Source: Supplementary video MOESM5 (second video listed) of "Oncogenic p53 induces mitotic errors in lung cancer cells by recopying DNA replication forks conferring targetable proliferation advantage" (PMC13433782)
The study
The authors use human lung cancer cell lines with mutant or wild-type p53, with or without p53 knockdown, to study DNA replication, cell division and tumor growth.

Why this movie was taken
It belongs to a set of live recordings comparing division in several lung cancer lines. These are H1048 cells, whose own p53 carries the R273C mutation, depleted of p53 by shRNA (label "H1048 shp53"); the matching control is mock-depleted (shCT). No drug is mentioned for this video. Cells stably express GFP-tagged histone H2B (green), which marks chromatin. Left: green fluorescence on black. Right: apparently the same field, green over a grey transmitted-light image (the paper does not describe the layout). Spinning-disc confocal. The figure legend gives 5 min per image, the methods 3 min for 24 h recordings, so the interval is uncertain. The first and last frames show no clock or scale bar.

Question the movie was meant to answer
How do p53-depleted H1048 cells go through mitosis, and are their chromosomes and nuclei divided normally or abnormally?

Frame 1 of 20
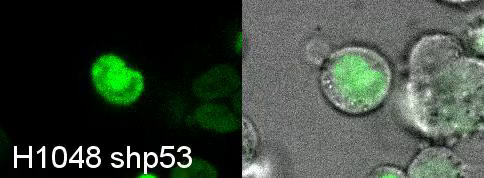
This H1048 lung cancer cell is still in interphase, or at most entering prophase: its H2B-GFP chromatin fills one large nucleus with a smooth, continuous edge, and neither separate condensed chromosomes nor a metaphase plate can be seen. The nucleus is kidney-shaped, with a deep notch on one side and a denser central mass of chromatin; the dimmer patches around it are probably nucleoli or less compact chromatin. A folded nucleus is common in cancer cells, so the notch alone does not show a faulty earlier division. The cell body is round and bears a small bleb or attached vesicle, but these cells often grow loosely attached, so roundness is weak evidence of mitosis. Nuclei in the neighbouring cluster carry much less H2B-GFP, probably from uneven expression or a different focal depth.

Normally, chromosomes condense, the nuclear envelope breaks down, and the spindle aligns the sister chromatids until the checkpoint permits anaphase; cytokinesis then gives each daughter one nucleus. R273C alters a DNA-contacting residue of p53, impairing its normal gene activation, and such mutants can gain other activities. Knockdown therefore removes mostly mutant protein, and the movie tests whether chromosomes still segregate evenly without it. One cell cannot settle that without the shCT control.

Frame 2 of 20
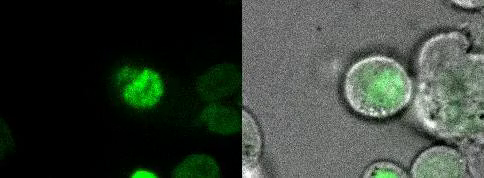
The cell has not divided or formed a metaphase plate. Its H2B-GFP chromatin still forms a broad mass with a rounded outline, so it is most likely in interphase or, at the latest, early prophase. The notch now looks like a cleft, with a dim lobe on one side and the main mass on the other. This is probably the folded nucleus seen at a new angle, the dim lobe lying partly out of the focal plane. A lobed nucleus or a separate small one is also possible, but the cell has shown no anaphase that could have produced it here. The dense chromatin has become a band beside a darker gap, perhaps a nucleolus or fold. Coarser texture could mean early condensation, but rotation explains it equally well.

The cell body stays round and has drifted up to the neighbouring cluster, as expected of a loosely attached cell. Its small bleb has almost vanished, through retraction, detachment or loss of focus.

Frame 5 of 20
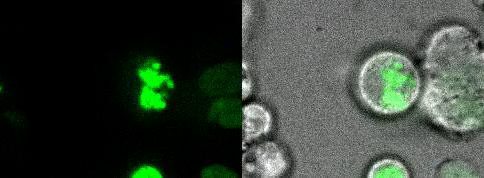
The cell has entered mitosis and is now in prometaphase. Its chromatin first lost the side lobe and became a coarse, rounded mass, as in prophase. By the next image the smooth nuclear outline had given way to lumpy, intensely H2B-bright clumps, so the envelope had almost certainly broken down. These two steps took two image intervals, about 6–10 min if no images were skipped, and the clumps then drew together over a third. The coarser texture I attributed equally to rotation in the last note was therefore probably early condensation.

The chromosomes now form an uneven, elongated mass with a deep gap, a projecting arm and a small clump at one end. Microtubules are probably capturing kinetochores and pulling chromosomes toward the spindle equator, although the spindle is unlabelled. Scattered chromosomes are normal at this stage, so they do not yet show a p53-related defect. Chromatin fragmentation in apoptosis is less likely, because the cell remains round, smooth and unblebbed. No sister chromatid separation is evident.

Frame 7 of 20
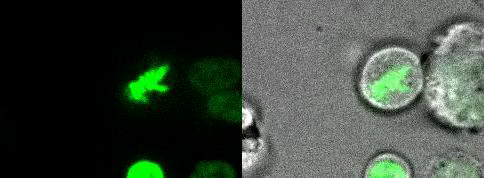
The cell is still in prometaphase, and its chromosomes are gathering toward a plate. Over two image intervals, about 6–10 min, the loose H2B-bright clumps and the gaps between them gave way to a narrower, more continuous bar nearer the cell centre. Congression, in which kinetochore microtubules and chromokinesins move chromosomes toward the spindle equator, probably drives this. The bar also turned to an oblique angle, mostly in the second interval; either the spindle rotated or this loosely attached cell rolled, and a changed viewing angle could account for some of the apparent narrowing.

Alignment is incomplete: an arm branches from the bar and one end is bent and broad. Late-congressing chromosomes would explain this, and their unattached kinetochores would normally keep the checkpoint active. A branched plate can also mark a multipolar spindle, but without visible poles this remains a guess. Sister chromatids have not visibly separated, so neither a segregation error nor a p53-related defect is shown yet.

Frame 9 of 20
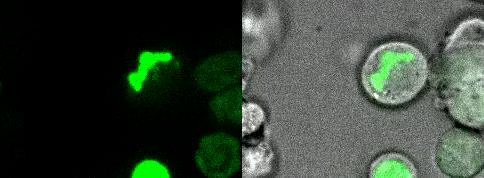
The cell is still in mitosis before visible anaphase; its chromosomes first approached a metaphase plate, then appeared as a bent band. In the first interval the branching arm disappeared, either by congressing into the bar or by leaving the focal plane, and the H2B mass became a long, knobbly bar through the middle of the cell, more than twice as long as wide. That is close to a plate seen edge-on, so most chromosomes in this plane had probably reached the spindle equator. Over the next interval it became a smoother, sharply bent band about a quarter of a cell radius off centre. Spindle or whole-cell rotation probably explains much of this, because loss of alignment need not occur for a curved plate to look different at another angle.

Faint H2B signal inside the bend and beyond one end suggests that some chromatin lies out of focus, so the band may be a slice through a curved or tilted plate. A multipolar spindle could also bend the plate, and the off-centre position could reflect an off-centre spindle; neither can be settled without labelled poles. One half of an anaphase, with its partner out of focus, is possible but less likely, as no second bright mass is visible. A segregation defect remains unproven.

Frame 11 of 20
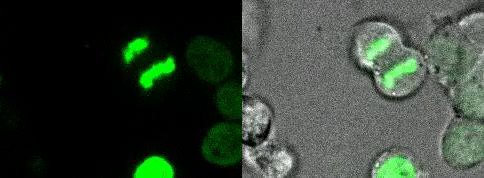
The cell has separated its chromosomes into two sets and is now in late anaphase, with cytokinesis under way. One interval earlier, the chromatin was an open, irregular mass with a detached clump and thin strands around a gap. That was either a tilted metaphase plate or the start of sister separation. Over the next 3-5 min it resolved into two roughly parallel bars, and a deep furrow formed between them. APC/C has presumably activated separase to cut cohesin, while spindle forces pull the sisters apart and an actomyosin ring constricts the cell.

Two sets on one axis weaken my multipolar-spindle guess, although a third set could lie out of focus. Roughly six intervals (18-30 min) from envelope breakdown argue against a long checkpoint arrest. No lagging chromosome or bridge is visible in the gap, but thin or out-of-focus ones could be missed. One bar is clearly longer, which could mean unequal segregation, or simply different tilt or focus; a single optical section cannot decide.

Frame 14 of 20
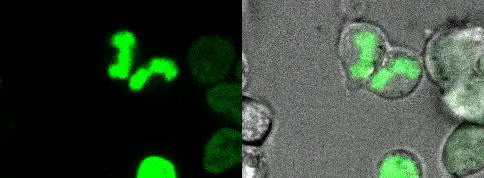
The cell has almost finished cytokinesis and is in telophase, with one chromatin mass in each daughter. Within one interval (3-5 min) the furrow narrowed to a thin link between well-separated daughters, probably an intercellular bridge. The daughter farther from the cluster pushed out a large protrusion at its pole, drew it back into an elongated body, and now has a smaller one at its side. Such protrusions are thought to relieve the pressure that ring constriction builds up, and relaxing the cortex at one pole is enough to make a large one-sided bleb (PMC8654997). The daughters then came back together and turned, as their cortices probably relaxed and their contact re-formed. Abscission itself cannot be seen.

Both chromatin masses thickened and curved, hollow sides facing away from the sister, as expected when chromosomes gather around each spindle pole. Decondensation may be starting, but neither mass has yet become a rounded nucleus.

The two masses are now within about 10% in area, so the unequal bars I noted earlier were probably due to tilt or focus. No H2B-positive bridge or lagging chromosome appeared even when the daughters were farthest apart; the two masses' near-touching ends reflect the daughters' turning. Small chromosome losses would escape this single section.

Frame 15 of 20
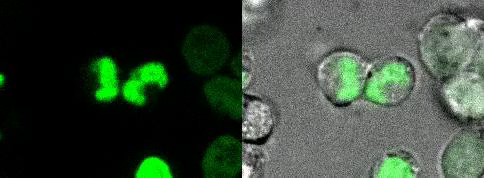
The daughters are still in telophase, and their chromatin is probably beginning to decondense. Over this one interval both H2B masses broadened and their edges became softer and more ragged, as expected when condensin-driven compaction is reversed and membrane spreads over the chromosomes, although a small focus change could also blur them. The envelope is unlabelled, so its reassembly is inferred.

One daughter's mass curls more tightly into a C around the presumed former pole, with a thinner junction between two lobes. The other stays bar-like, with faint signal along its polar side that is probably out-of-focus chromatin. Such curved masses often round up later, but they can also leave a lobed nucleus like the mother's.

The ends that nearly touched have moved only slightly apart. The haze between them is no brighter than overlapping blur from the two masses would give, but so narrow a gap could hide a thin bridge, so this image adds little to the earlier, wider view. The remaining side protrusion has gone, and both daughters are rounded but pressed together along a broad, flat contact, roughly half a daughter's width, consistent with cortical tension evening out while they stay attached; abscission remains unresolved.

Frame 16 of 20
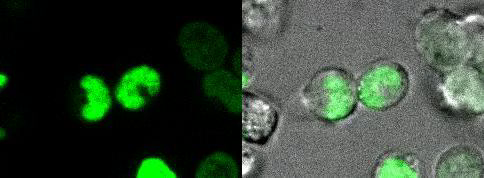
Both daughters are probably rebuilding interphase nuclei, in late telophase or just past it. Their H2B masses have swollen and their ragged edges have become smoother, continuous curves, as expected when the chromosomes are held together as one mass, decondense, and are enclosed by a nuclear envelope that then expands by nuclear import. The envelope itself is unlabelled.

The bar-like mass is now a kidney-shaped crescent, while in the sister the thin junction between lobes has filled in, giving one thick C around a smaller hollow. That makes a split into two nuclei in this daughter less likely, although a slight turn of the pair could also have changed the view. Both hollows still face away from the sister, probably marking where each spindle pole and centrosome sat. This offers a normal route to a notched nucleus like the mother's.

No H2B bridge or separate micronucleus is visible in this plane. The daughters still touch, so abscission remains unresolved.

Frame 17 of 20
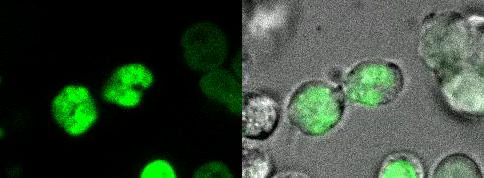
The daughters are pulling apart while their nuclei probably continue to expand and decondense. Both H2B masses now contain dimmer, mottled areas between brighter patches, as expected when chromatin loosens unevenly, although some dim areas may lie out of focus. One daughter's crescent has become a broad, rounded nucleus with a dark slit inside. Nuclear import and membrane growth could be filling its hollow, but so large a change in one interval suggests that the cell also rolled, showing the cup-shaped nucleus more face-on. The sister keeps its deep notch on the side facing away from its partner, so its nucleus remains lobed but in one piece.

The nuclei have moved farther apart, and the sister's cell body has lengthened, with only a narrow contact left. This fits tension on an intercellular bridge, perhaps from cortical activity or drift. A small bleb or vesicle has appeared beside the contact; it does not show abscission. No H2B strand spans the wider gap, further supporting clean separation in this plane.

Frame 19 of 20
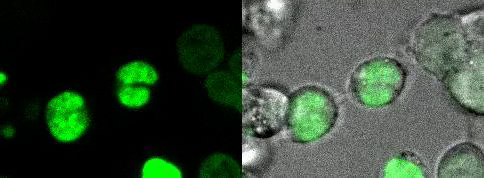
The daughters have separated into two round cells and are settling into interphase, although abscission remains unproven. Their narrow contact gave way first to a gap holding a small body, then to a wider gap with perhaps a faint thread. The body could be a midbody on a stretched bridge, or the bleb seen earlier; a bridge could also lie out of focus. Restored cortical tension and drift probably both help part them. No H2B strand crosses the gap.

Their nuclei now differ in shape. In one daughter the slit has blurred and mostly filled, leaving a rounded, mottled nucleus, as expected from continued expansion and decondensation. In the sister, the notch deepened, mostly in the first interval, into a long cleft. The lobes still join on the side facing the partner, where the H2B is about two-thirds as bright as in the lobes. Rolling of a cup-shaped nucleus could explain this, but my earlier doubt about two nuclei now looks too strong: a deeply lobed nucleus remains likelier, yet one section cannot exclude binucleation. The mother had a similar cleft.

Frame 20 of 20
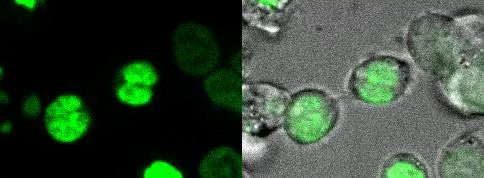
Both daughters remain separate and probably in early G1, with their nuclei still reorganising. The more lobed nucleus now shows H2B signal joining its two lobes near the middle, where the last image showed an almost complete cleft. Such a quick change probably reflects slight rolling or refocusing, and it favours one deeply folded nucleus over binucleation, although overlapping lobes could look the same. The other nucleus stays rounded, with dim patches and lines between brighter chromatin that may be re-forming nucleoli or shallow folds.

A faint thread may still cross the gap, so abscission is unproven, but it carries no visible H2B. The small H2B bodies beside the rounder daughter lie in a granular neighbour that may be dying, so they are not evidence of micronuclei from this division.

This p53-depleted cell therefore divided in two, with no gross segregation error visible in this plane. Small chromosome losses could be missed, and any effect of p53 depletion requires many cells and the shCT control.

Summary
Mitosis must compact the duplicated chromosomes, align them on a spindle and give each daughter one set. Times assume 3–5 min per image with none skipped. This p53-depleted H1048 cell began with one notched nucleus. Its chromatin condensed, and by about 9–15 min the smooth nuclear outline had broken into H2B-bright clumps, probably marking envelope breakdown. The chromosomes gathered into a branched bar (18–30 min), then a nearly central, plate-like bar (21–35 min), then a bent, off-centre band, presumably drawn by spindle microtubules and seen at changing angles. They separated into two sets by about 30–50 min, roughly 18–35 min after breakdown, so a long checkpoint arrest is unlikely. A furrow, presumably driven by an actomyosin ring, was already deep in that image and had narrowed to a thin link by 33–55 min. The daughters then pressed back together. By 45–75 min the chromatin masses had swollen and smoothed, as expected during decondensation and envelope reassembly. The daughters parted after 48–80 min, ending at 57–95 min as two round cells, one with a rounded nucleus and one with a deeply lobed nucleus. Abscission was never resolved.

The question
The movie answers this partly. This cell completed a two-way division without visible gross missegregation. Frames 4–9 show its chromosomes gathering, frame 11 shows two sets with a furrow, frame 12 shows well-separated masses without an H2B bridge, frames 13–14 show them similar in size, and frames 16–20 show one main nucleus per daughter. The unequal bars in frame 11 were probably a tilt or focus effect. Nuclear form is less clear: one daughter's deep cleft favours a folded nucleus, but one optical section cannot exclude binucleation, fine bridges, small micronuclei or loss of single chromosomes.

The paper's shCT control movie shows a contrasting cell: an H2B strand links its separating masses at an arrow added by the authors, its nuclei later stay joined by a fine H2B thread, and no clear boundary divides the cell body between them at the end. The p53-depleted cell looks cleaner, the direction expected if the mutant p53 promotes errors. But this is one selected cell from each condition, so it cannot show how p53 depletion changes division or the frequency of errors.

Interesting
1. Both telophase masses curved around hollows facing away from the sister (frames 14–16), and one daughter ended deeply lobed, like the mother. Chromatin wrapping around a spindle pole may create lobes that persist. In the paper's H1975 shCT movie a daughter nucleus re-formed around a central hole that persisted to the last image, so such hollows can last and do not require p53 depletion; doughnut-shaped nuclei are proposed as a marker of chromosomal instability (PMC10822581). I am moderately confident in the curvature but unsure of its link to the final lobes, because the cells rolled. Three-dimensional imaging with lamin and centrosome markers through G1 would test this.

2. The chromosome mass was branched, then straight and central, then bent and off-centre, before two sets separated (frames 7–11). Extra poles may have formed transiently and clustered: in chromosomally unstable colorectal cancer cells, multipolar spindles are frequent early in mitosis, yet almost all cells divide in two (PMC2719800). Late congression or a tilted plate is at least as likely here. My confidence is low. Live tubulin and centrin imaging would show pole number, and kinetochore markers would reveal merotelic attachments.

3. One daughter made a large polar protrusion during late cytokinesis and drew it back, then made a smaller one at its side (frames 12–15). These may release pressure from ring constriction; relaxing the cortex at one pole experimentally gives a large one-sided bleb and shape oscillation (PMC8654997). I am sure of the protrusions but not their function. Myosin and membrane reporters, with altered adhesion or contractility, would test this.

